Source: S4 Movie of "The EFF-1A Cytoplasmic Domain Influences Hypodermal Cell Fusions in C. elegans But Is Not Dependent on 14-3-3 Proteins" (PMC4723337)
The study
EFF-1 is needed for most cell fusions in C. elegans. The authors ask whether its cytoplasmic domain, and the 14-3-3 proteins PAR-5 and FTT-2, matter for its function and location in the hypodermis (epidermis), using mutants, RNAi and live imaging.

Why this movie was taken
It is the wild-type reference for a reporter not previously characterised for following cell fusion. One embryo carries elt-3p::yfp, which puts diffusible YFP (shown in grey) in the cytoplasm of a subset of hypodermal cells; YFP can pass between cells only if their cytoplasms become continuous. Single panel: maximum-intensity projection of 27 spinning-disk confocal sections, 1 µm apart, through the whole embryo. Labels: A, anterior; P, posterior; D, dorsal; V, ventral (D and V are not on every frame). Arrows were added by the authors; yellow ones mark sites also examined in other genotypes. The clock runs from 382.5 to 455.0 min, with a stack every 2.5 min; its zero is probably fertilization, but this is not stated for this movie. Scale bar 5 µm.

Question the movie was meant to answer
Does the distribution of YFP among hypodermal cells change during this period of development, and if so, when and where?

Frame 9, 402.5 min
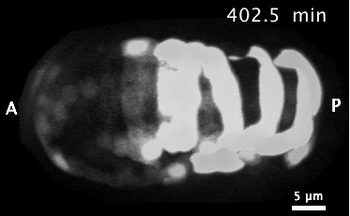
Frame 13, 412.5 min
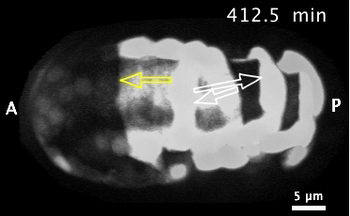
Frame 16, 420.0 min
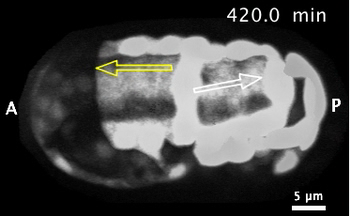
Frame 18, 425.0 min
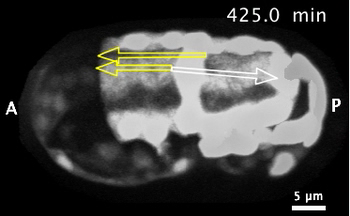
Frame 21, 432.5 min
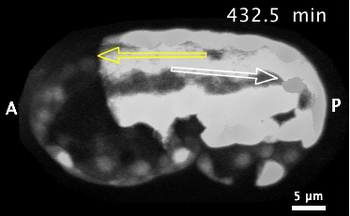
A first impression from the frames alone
Fusions occur in near-synchronous pairs on either side of a closed central strip. Seen: the front cell opens into the anterior pair at 410 min, and the wedged cell behind the central strip fills at 412.5 min. The next anterior and posterior cells both fill between 417.5 and 420 min. Both sides of the central strip open by 430 min. Established: dorsal hypodermal fusions have been described as an anterior-to-posterior wave (PMC7151205). Inference: two separate compartments seem to advance in step, which a simple wave or a spread from one nucleus would not predict. A shared clock, symmetric tension or positional licensing of membrane pairs could do this. In one embryo sampled every 2.5 min it could be coincidence.

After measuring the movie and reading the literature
Worm skin patches grow apart, join at bridge
In one worm embryo two separate patches of fusing skin cells grew on either side of one unfused cell, taking in neighbours a few minutes apart before that cell joined both, and the near-matching timing of two pairs of fusions could be chance.

The worm's main skin syncytium, hyp7, forms when dorsal epidermal cells merge; here merging shows as YFP moving from bright into dark cells. The first reader saw fusions in near-synchronous pairs around a closed central strip. The test that would settle this, border times across many wild-type embryos, cannot be run: there is one wild-type movie.

The geometry is seen. Between 407.5 and 410 min the anterior half of a saturated block empties into the dim pair ahead of it, leaving a sharply bordered bright strip, apparently one cell. By 412.5 the wedge cell behind mixes with its neighbour. The strip stays bright until 427.5 and is continuous with both compartments at 430. In this embryo two partial syncytia grow separately and are bridged late, which is not a strict front-to-back wave.

The synchrony is weaker than described: 2 of 2 pairs fall within one frame, 0 of 2 in the same frame. The second posterior cell is part-filled at 417.5 (37 to 88), before the second anterior cell at 420 (43 to 150). Anterior leads one pair, posterior the other. The anterior fusion at 390 has no partner.

Is that more than chance? Random times give two such pairs in 17% or 9% of draws for windows of 410-430 and 405-435, but 4.4% for 390-435. Two against three events give p = 0.45, three against three p = 0.79, and relabelling keeps the pairing in 4 of 6 cases, though that takes the clumping as given. The strip and the tail gap, at 430 and about 432.5, make a third near-coincidence that I did not simulate. With so few events the data do not require coupling, and do not exclude it.

Other embryos do not settle it. In the ftt-2 junction movie borders open at one site, then in a mostly rearward run, with a border between domains persisting for a while. In the ftt-2 YFP movie a forward step at about 235 has no rear partner, but the next, at 240, is one frame before the rear fills. Fig 4, at 10-min steps, is too coarse but shows two starting sites.

Clipping limits everything: bright cells read about 205-214, so only entry into dark cells is trusted.

The paper already draws this sequence: Fig 3 arrows mark the limits of 'each successively expanded multinucleated cell'. I found no discussion of pairing. A review describes an anterior-to-posterior wave. The 1994 description was not read.

I judge this ordinary, already annotated stepwise fusion (about 80%); coordinated pairing is possible but unsupported (about 8%), and its cause is untested.

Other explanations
1. Shared clock, tension or positional licensing of matched borders. For: 2 of 2 pairs within one frame, both sides of the strip open in the same frame, tail gap one frame later, one similar near-coincidence in S5. Against: leader reverses, the 390 event is unpaired, chance gives 9-17% in short windows, no clear pair in S6. Mechanism untested. About 10%.
2. Simple anterior-to-posterior wave. For: PMC7151205 states it; the posterior borders of S6 roughly follow it. Against, in this embryo: an anterior event at 420 follows posterior ones at 412.5 and 417.5, and the middle strip opens after both. As a full account about 5%; it may hold on average.
3. Display artefact: clipping hides borders or makes a false strip. For: clipping is severe. Against: the strip keeps sharp edges against unsaturated cytoplasm on both sides for about 17.5 min, and the eff-1 mutant in Fig 3 stays variegated. About 3% for the compartments; clipping does blur posterior timing.

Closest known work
PMC4723337 (opened) is nearest: same movie, stepwise fusion limits drawn by arrows. What is left beyond it is only the near-matching of two pairs in one embryo, which chance can explain.
PMC7151205 (opened): review stating that dorsal fusions occur as an anterior-to-posterior wave. Differs: no border-by-border timing in the passages read; this embryo does not follow strict order.
PMC5612239 (opened): hyp7 fusion in wild type and RNAi, 17 dorsal precursors, 13±1 fusions by twofold stage (n=12), imaging every 2 min, counts every 10 min. Numbers, not order by position, in the passages read.
PMC12772960 (opened): 23 embryonic fusions form hyp7 in progressive rounds; no order in the passages read.
Podbilewicz and White 1994 is cited by these; it was not found in the searches and not read, and may give the order.

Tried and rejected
- Repeated or spliced frames in S4: none, all frame differences above 4. S5 and S6 contain held frames, so their clocks were read.
- YFP dilution to see which side the strip opened to: rejected, pixels are clipped.
- Automated border timing in S6 not attempted; ordering there, and event times in S5, are by eye.
- S7, S1 and S3 as replicates: rejected; disorganised embryo, fusion-delayed mutant, and puncta reporter respectively.
- Late region values (after about f17) discarded for border timing, except the strip, which was checked by eye, because rotation moves cells out of the boxes.
- Strip opening and tail-gap filling as a third pair: noticed, not simulated; assigning the strip to one side would be arbitrary.
- An earlier version of this report said the pairing was absent from S5 and S6; corrected to ambiguous in S5.
- Literature searches found no openly licensed border-by-border order.

